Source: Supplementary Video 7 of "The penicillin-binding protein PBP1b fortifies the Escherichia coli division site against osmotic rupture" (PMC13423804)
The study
The authors ask what the cell wall synthase PBP1b does in Escherichia coli division, using cryo-electron tomography, atomic force microscopy, genetics, live imaging and purified proteins. PBP1b has a longer (alpha) and a shorter (gamma) form, which differ in the cytoplasmic N-terminal end.

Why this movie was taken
It is a cell-free test of the alpha N-terminal peptide. Purified FtsZ (Alexa Fluor 488 label, 1.25 µM) and unlabelled FtsA (0.4 µM), which attaches FtsZ to membrane, self-organised with ATP and GTP on a supported lipid bilayer on glass. His-tagged, Cy5-labelled wild-type peptide (0.4 µM) was added to the chamber at 2 min. TIRF microscopy shows fluorescence at or near the membrane. Two panels show the same field: left, yellow, presumably FtsZ; right, magenta, presumably the peptide (the panels are unlabelled; inferred from the caption and the dark right panel at the start). One frame per 2 s; printed clock (min:s) from 00:00 to 15:00. Scale bar 5 µm.

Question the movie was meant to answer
Does adding the peptide affect FtsZ at the membrane, and how do the two signals relate in space and time?

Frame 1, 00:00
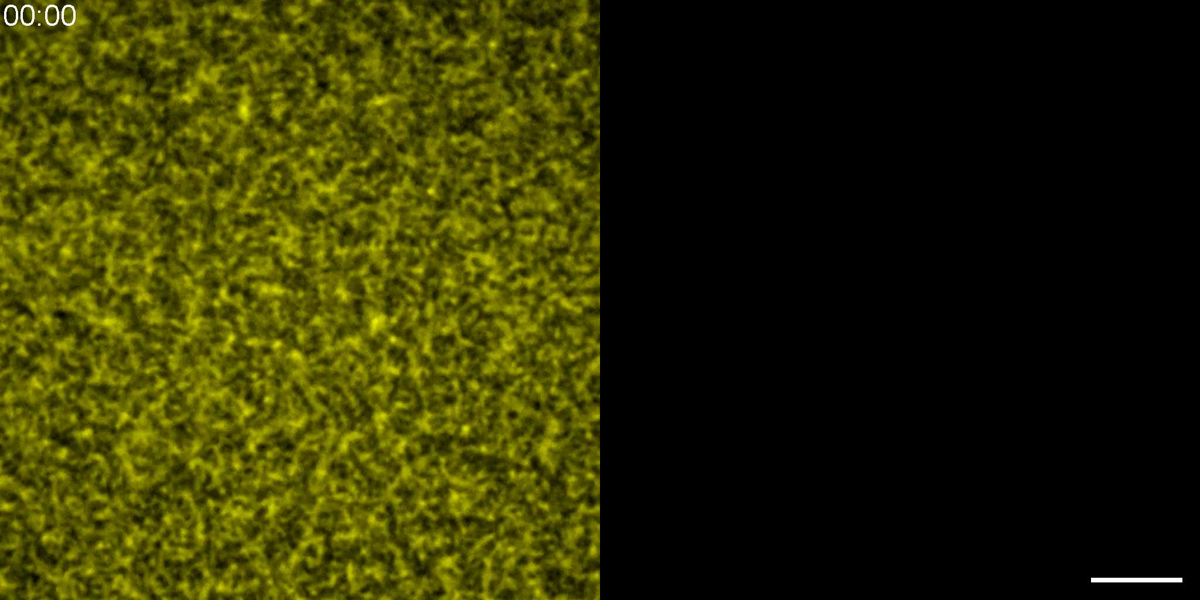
This is a minimal rebuilding of the inner face of the *E. coli* division site, without cells or a cell wall. FtsZ, a tubulin homologue, polymerises with GTP. FtsA, an actin homologue that binds ATP, grips the tail of FtsZ and anchors the filaments to the bilayer through its amphipathic helix. In other reconstitutions such filaments treadmill, adding subunits at one end and losing them at the other as GTP is hydrolysed, and they align into moving bundles and swirls. In cells, this guides the septal wall-building machinery.

At 2 min the chamber will receive the cytoplasmic N-terminal peptide of alpha PBP1b, cut off from the synthase's membrane span and catalytic domains. The test is whether this short tail alone can act on FtsZ–FtsA, and whether it gathers where the filaments are. If the bilayer carries nickel lipids, which is not stated, the His tag could tether the peptide independently of FtsZ.

For now FtsZ, presumably the textured signal, is already assembled on the membrane as a dense, fairly even mesh of short, curved, interwoven bundles, with some arcs about a micron across and only small gaps. The peptide channel is empty, as expected before addition. One frame cannot show treadmilling.

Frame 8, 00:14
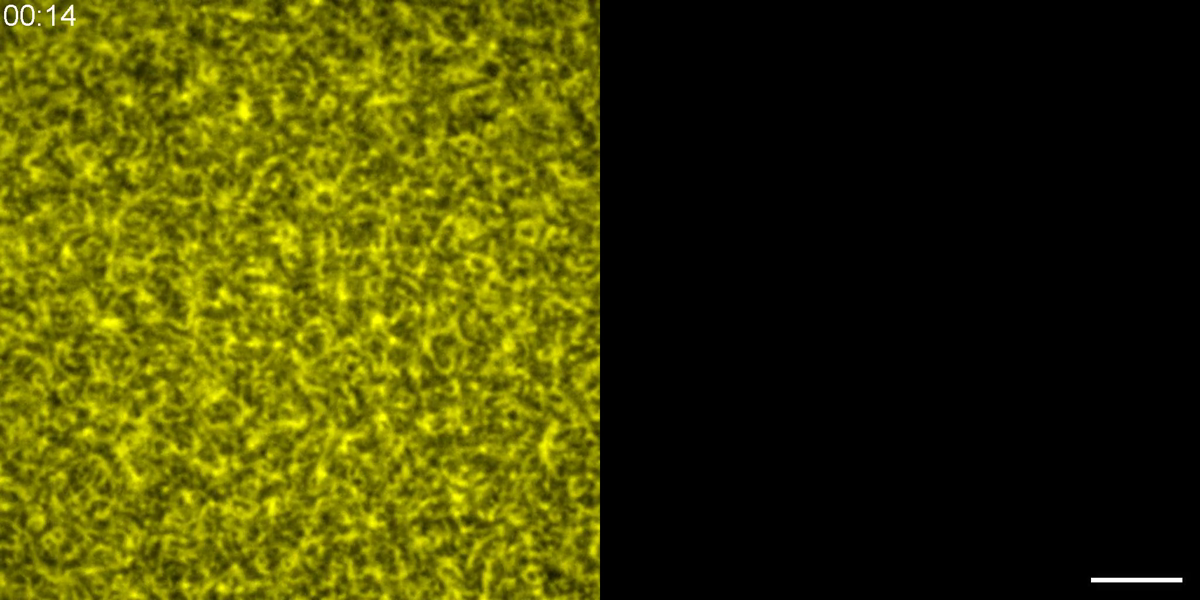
FtsZ is still building up on the membrane before any peptide arrives, so the baseline has not yet reached a steady state. The FtsZ signal rises across the whole field, fastest over roughly the first 10 s, and the gaps between bundles fill in. This probably means that more filaments are assembling and docking through FtsA, although a settling of focus could add to the brightening.

The filaments are also becoming better organised. Some short, loosely curved bundles now form clearer arcs and nearly closed rings about 1–2 µm across, while several brighter clusters stay in place. In other FtsZ–FtsA reconstitutions, intrinsically curved filaments treadmill at tens of nanometres per second and align sideways into such rings. The gradual remodelling here fits that speed, but no subunit flow can be followed directly.

The peptide channel stays empty, so FtsZ and FtsA account for this change alone. Any later effect of the peptide must be judged against this rising baseline.

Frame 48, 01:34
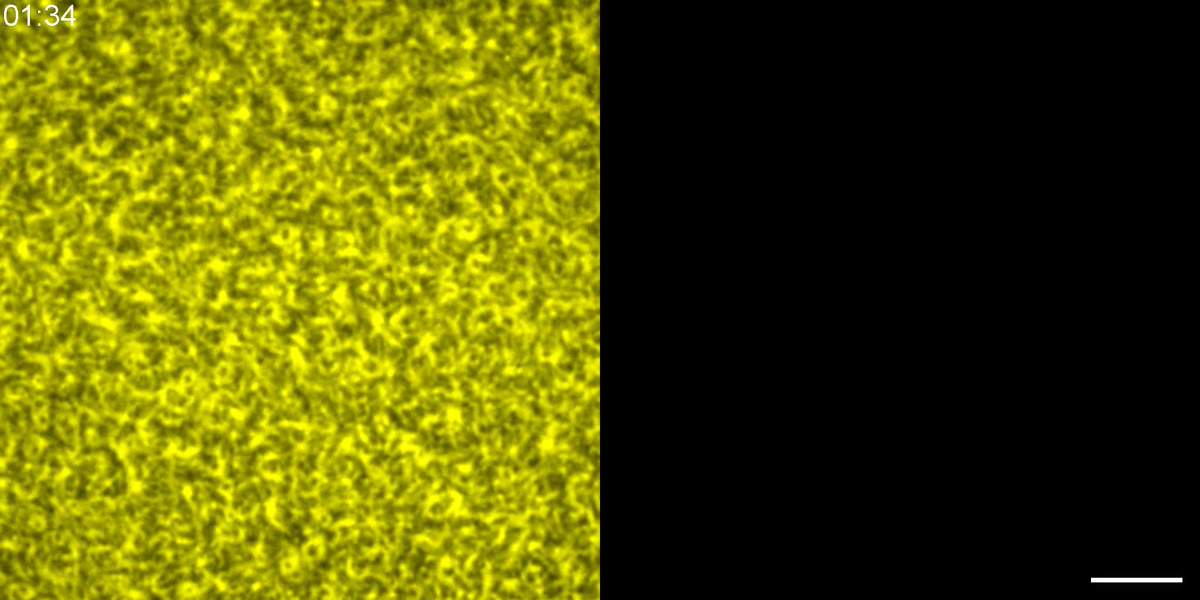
FtsZ is still being recruited and reorganised by FtsA alone: the peptide channel stays dark, as it should before the 2 min addition. The FtsZ signal climbs gradually through the interval, and the gaps between bundles brighten most, so the bundles stand out less. More short filaments docking between existing bundles would explain this, although a slight loss of focus could also soften the mesh, and the brightest bundles may be near display saturation.

Within this denser layer the bundles turn over. Several loops open or dissolve within about 40 s, while a new thick, elongated bundle has appeared by 00:54 and persists to 01:34. Some small rings and bright clusters outlast their neighbours. Probably, GTP-driven subunit exchange continually rebuilds the filaments while lateral contacts hold some bundles together longer; flow direction cannot be read here.

The pre-peptide baseline is therefore a slowly rising, constantly remodelling mesh, so further brightening alone would not prove a peptide effect.

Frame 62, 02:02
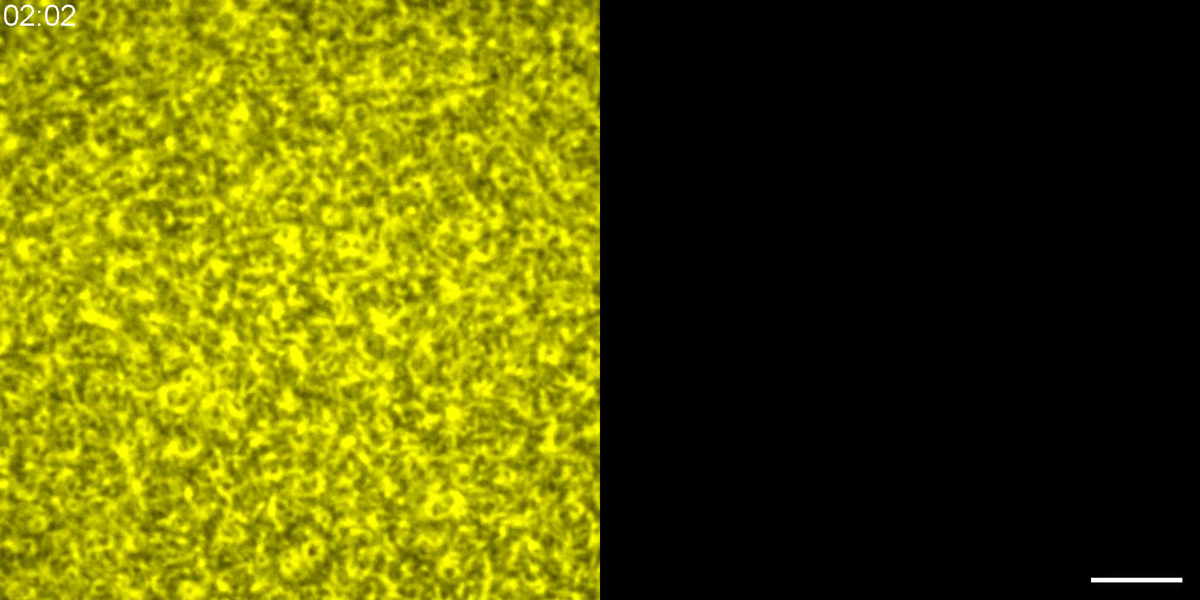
FtsZ and FtsA are still working without detectable peptide at the membrane. The clock has just passed the nominal 2 min addition, but the peptide channel is dark at 02:02. One possibility is that the peptide has not yet reached the bilayer: diffusion across a millimetre of fluid would take far longer than seconds, so arrival depends on mixing. Too little bound peptide to show at this display setting would look the same.

The FtsZ layer brightens only slightly, so net recruitment is now slow, while local exchange continues. The thick, elongated bundle persists and stands out more by 01:58, and several compact clusters and small rings also hold their places. Between them, finer arcs change shape within 10–20 s, and one small gap deepens from about 01:52. Probably subunits and short filaments turn over everywhere, but side-by-side contacts stabilise the thicker bundles. This is the last clear reference before peptide binding: a dense, nearly level mesh with no abrupt reorganisation.

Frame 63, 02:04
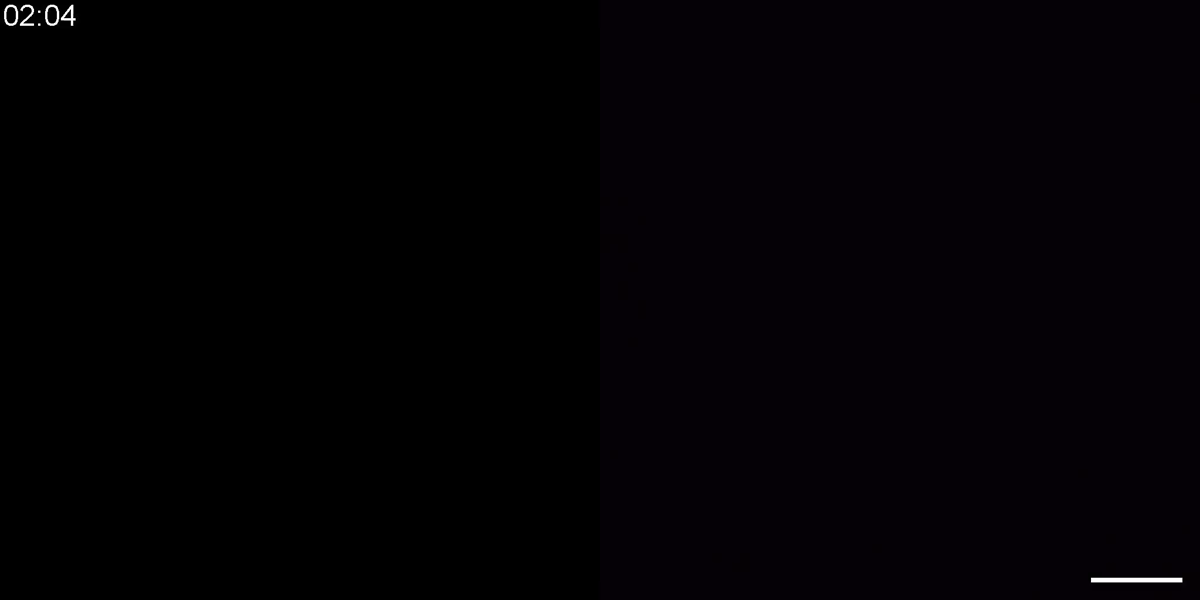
The FtsZ layer almost certainly has not vanished. Its signal drops from a dense, bright mesh to black everywhere within one 2 s step, with no shrinking bundles or spreading front. In other reconstitutions, FtsZ subunits turn over in several seconds and disassembling networks fade unevenly, while even released FtsZ would leave some haze. A pause in illumination or acquisition while the peptide is pipetted in explains this better, so the frame says nothing about how FtsZ responds.

The peptide channel gains only a very faint, featureless glow. It could be stray light, a changed background level or the first peptide in solution, but it shows no filament pattern and is not evidence of binding.

The dark peptide channel at 02:02 therefore probably just preceded the addition, rather than showing slow delivery as I suggested. The real test is whether the same bundles and rings are still there when the FtsZ signal returns.

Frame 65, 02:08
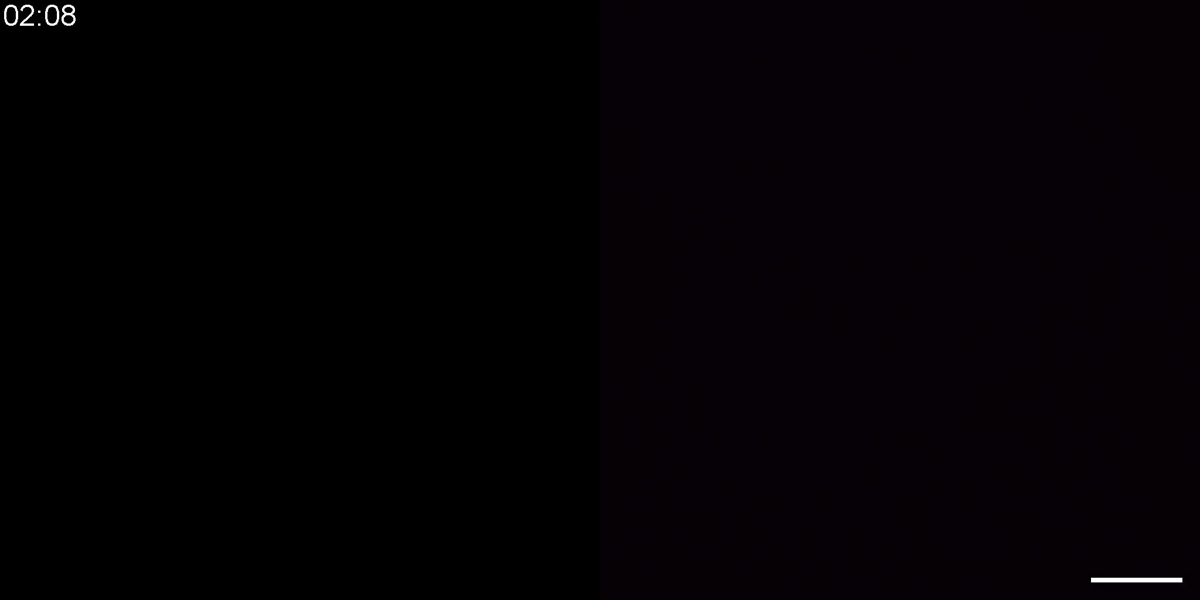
The FtsZ–FtsA layer is still out of view, so these 4 s say nothing about how it responds to the peptide. The FtsZ panel remains completely black, without the residual bundles or haze that real disassembly would probably leave, which continues to favour a gap in illumination or acquisition during the addition. Underneath, FtsZ is presumably still exchanging subunits on the bilayer while the peptide mixes into the chamber, but neither process can be seen.

The peptide channel shows only the same near-black glow, now with broad, blocky unevenness of about one display step, which is too small to separate from image compression. It draws no arcs, rings or clusters like those FtsZ formed before the gap, so there is still no evidence that the peptide has bound either the filaments or the membrane.

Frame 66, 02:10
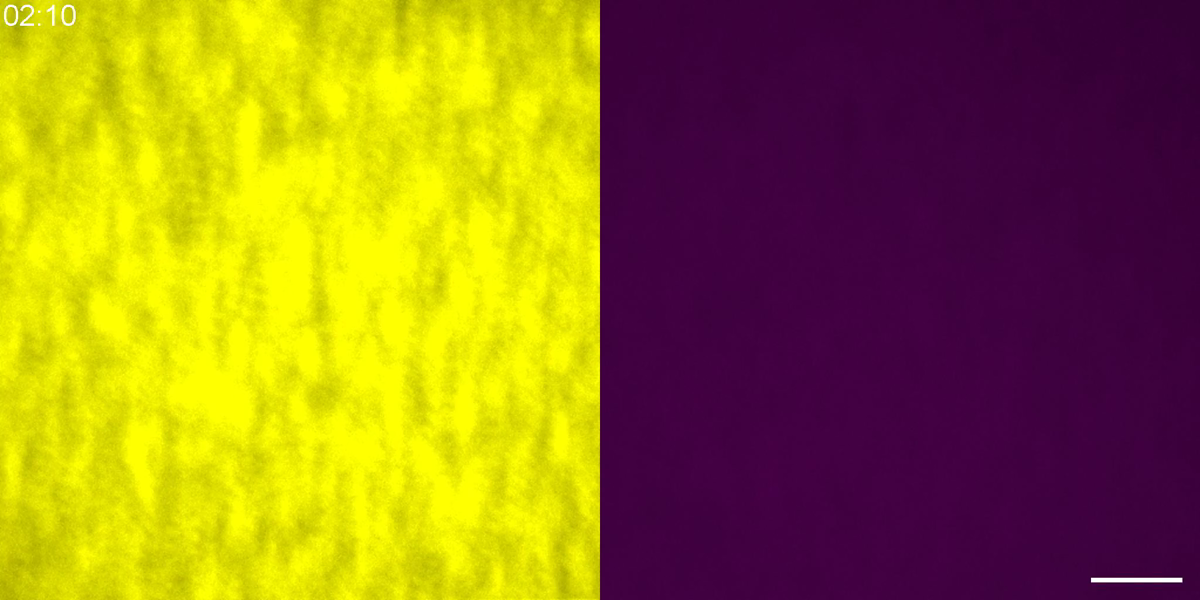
FtsZ is still abundant on or near the membrane, and the mesh has kept its coarse layout. Its signal returns within one 2 s step, across the whole field, too abruptly for a lost layer to have regrown evenly, so the preceding blackness was almost certainly a recording gap. The broad brighter and dimmer areas repeat those of the 02:02 mesh, displaced by about 0.7 µm, so the chamber was nudged during the addition.

The fine arcs and rings have given way to smears, all elongated in one direction. Real alignment of curved bundles would probably give sharp edges and varied local directions, so defocus or movement from pipetting is likelier. The brighter, partly saturated signal is therefore not good evidence of extra recruitment, and fine reorganisation cannot yet be judged.

The peptide channel now has a clear but almost featureless glow, fading toward one corner. This probably reports peptide arriving in solution near the bilayer, or spread evenly on it. Even the coarse FtsZ patches have no matching bright peptide pattern; if anything the peptide is slightly weaker there. Selective binding to FtsZ is not yet shown.

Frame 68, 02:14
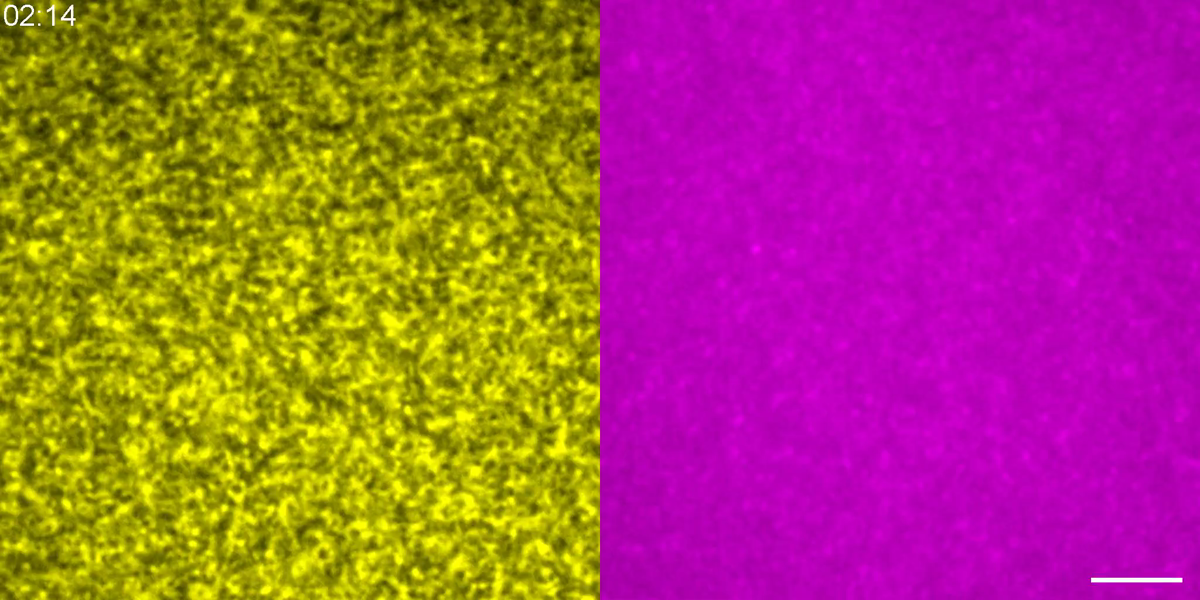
The FtsZ-FtsA mesh has come through the addition almost unchanged. By 02:14 its short curved bundles and small rings are sharp again, and they are the same bundles seen at 02:02, displaced together by about 0.6 µm. They match as closely as two views 12 s apart did before the peptide, so nothing beyond ordinary remodelling happened in the gap. The smears at 02:10 were therefore defocus or movement. FtsZ saturates most of the field at 02:12, then dims abruptly, reopening dark gaps. This could be the first loss of FtsZ, or focus and illumination settling.

Peptide has reached the membrane in quantity and is now gathering on the FtsZ network. At 02:12 its signal is a smooth glow that does not follow the mesh. By 02:14 it has a faint grain that repeats the bundles and gaps of FtsZ, with a few small spots. Bleed-through from FtsZ is unlikely, because FtsZ was brighter at 02:12 without giving this pattern. The grain is weak over a large diffuse pool, so only part of the peptide signal is on filaments. It could bind FtsZ itself or the unlabelled FtsA beneath.

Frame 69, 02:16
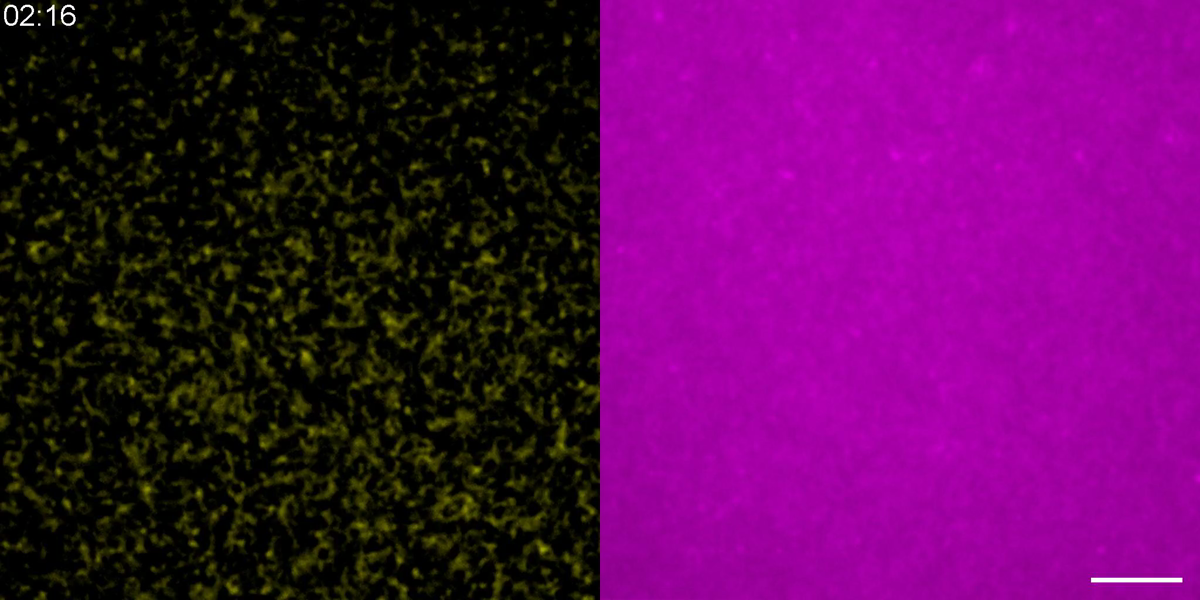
The peptide now marks the FtsZ network clearly, just as the FtsZ signal falls away. The fine peptide grain repeats the mesh seen at 02:14 even more closely than before. FtsZ drops about tenfold in 2 s while the grain keeps most of its contrast, so the pattern cannot be FtsZ light leaking into the peptide channel. Peptide is therefore sitting on the bundles, or on FtsA beneath them. Most of its signal is still a diffuse glow, and a few brighter spots appear that do not follow the mesh.

The FtsZ bundles are still in place: several small rings, a larger loop about 1-2 µm across and many clusters keep their position and outline. The brighter bundles keep roughly 70% of their contrast, and the rest of the fall looks like an almost even layer being removed from the whole field. Sparse filaments between bundles, or FtsZ in solution close to the membrane, may have gone first. A shift in illumination or display background would also remove an even layer, and the gaps are now clipped to black, so release cannot be measured here. In other reconstitutions, FtsZ subunits stay in filaments for about 6-7 s (PMC6917738), so loss of most FtsZ within 2 s would be very fast.

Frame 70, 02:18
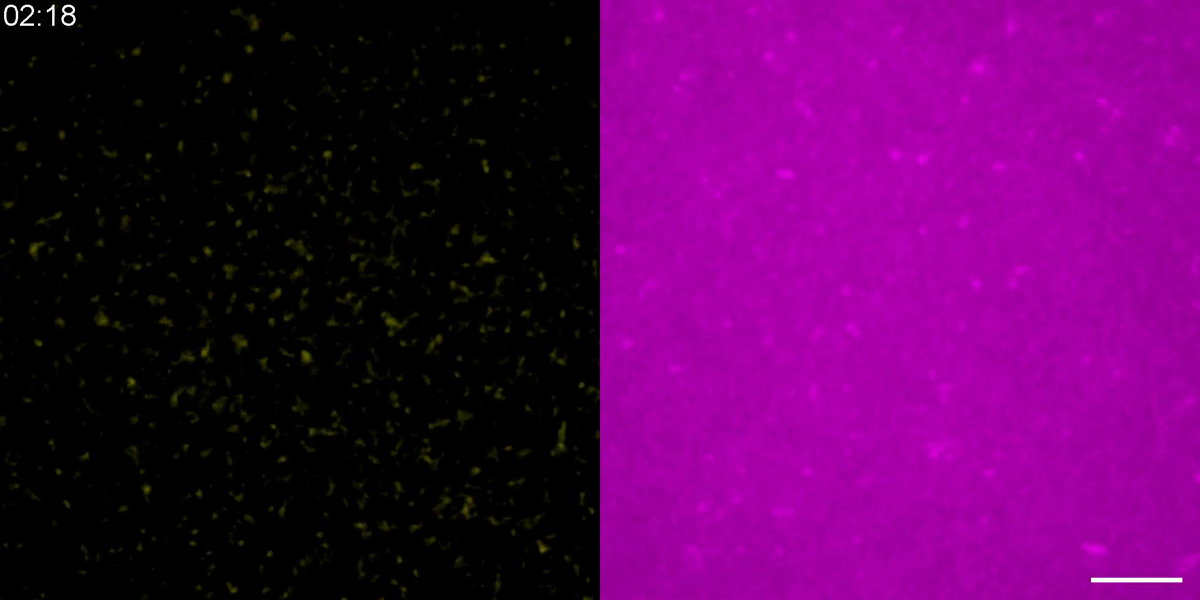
FtsZ is probably leaving the membrane for real. Its signal falls steeply again while the peptide glow holds steady and its spots sharpen, which argues against lost focus. The connected mesh is now scattered clusters and short fragments in the places that were brightest at 02:16, and the large loop survives only as broken pieces. Thin bundles may be detaching or depolymerising first, leaving thicker ones, though an even loss of signal with clipped blacks would look similar.

The peptide keeps the outline of the mesh even where FtsZ has gone black, so it outlasts the visible FtsZ there. It may be held by FtsA that is still on the bilayer, or by FtsZ below the display cutoff. Because peptide reached the network within seconds before this loss, it could be weakening FtsZ-FtsA attachment or filament contacts, though dilution or the added buffer would act at the same moment.

Discrete peptide spots are a second population. Several from 02:16 stay put and more appear, and they sit on the brightest FtsZ fragments no more often than chance would give. They could be small peptide assemblies on the bilayer. The peptide is thus recruited to the network broadly, but not concentrated at the last FtsZ fragments.

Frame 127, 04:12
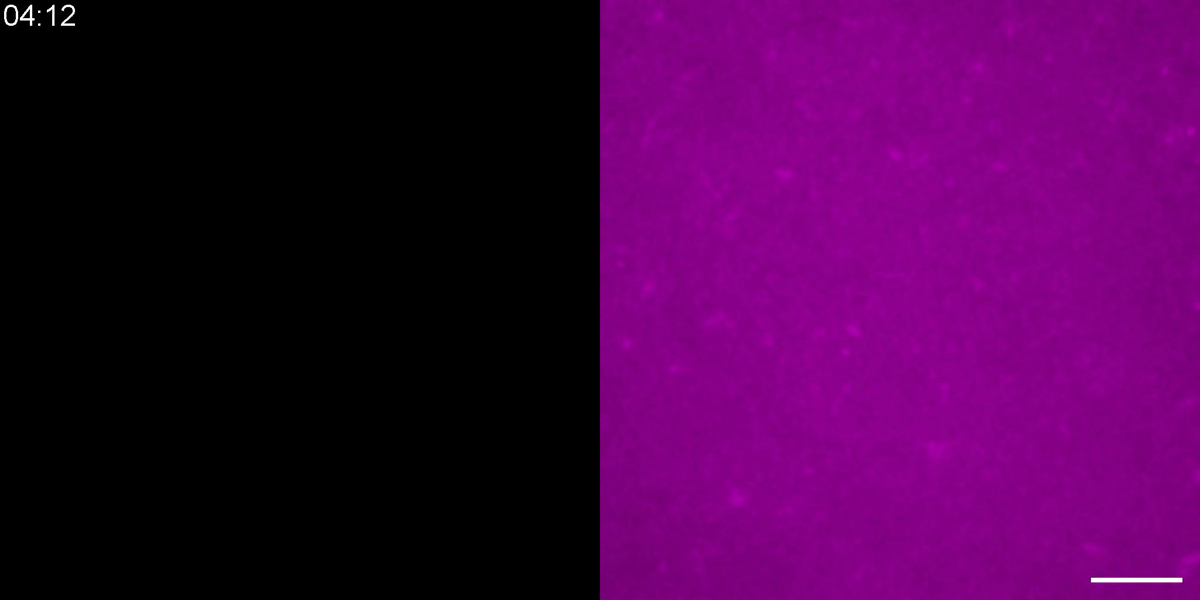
FtsZ has left the membrane almost completely by the display, and no visible network reforms. The last fragments fade by about 02:30, and every later view to 04:12 is black. Unlike at 02:04, this follows stepwise fragmentation and lasts over 90 s while the peptide stays visible, although a fault limited to the FtsZ channel remains possible.

The peptide keeps a print of the lost mesh. Its fine pattern still repeats the bundles of 02:14 at about full strength until 02:34-02:38, then fades sharply by about 02:56, leaving a weak trace at 04:12. Either the peptide stays for a while on FtsA, whose wild-type form remains on bilayers for tens of seconds (PMC9098913), or bundles too dim to display lasted until then. The diffuse glow also dips until about 02:56 and partly recovers, probably as the peptide mixes through the chamber.

The peptide may block the FtsZ-FtsA grip, strip FtsA from the bilayer or destabilise the filaments. In the companion movie with the R6E mutant peptide, the mesh survives a similar addition, so pipetting and dilution alone are unlikely to explain this loss.

Several discrete peptide spots occupy the same places at 02:18 and 04:12, so visible FtsZ is not needed to hold them. Unlabelled FtsA, lipid or surface defects could.

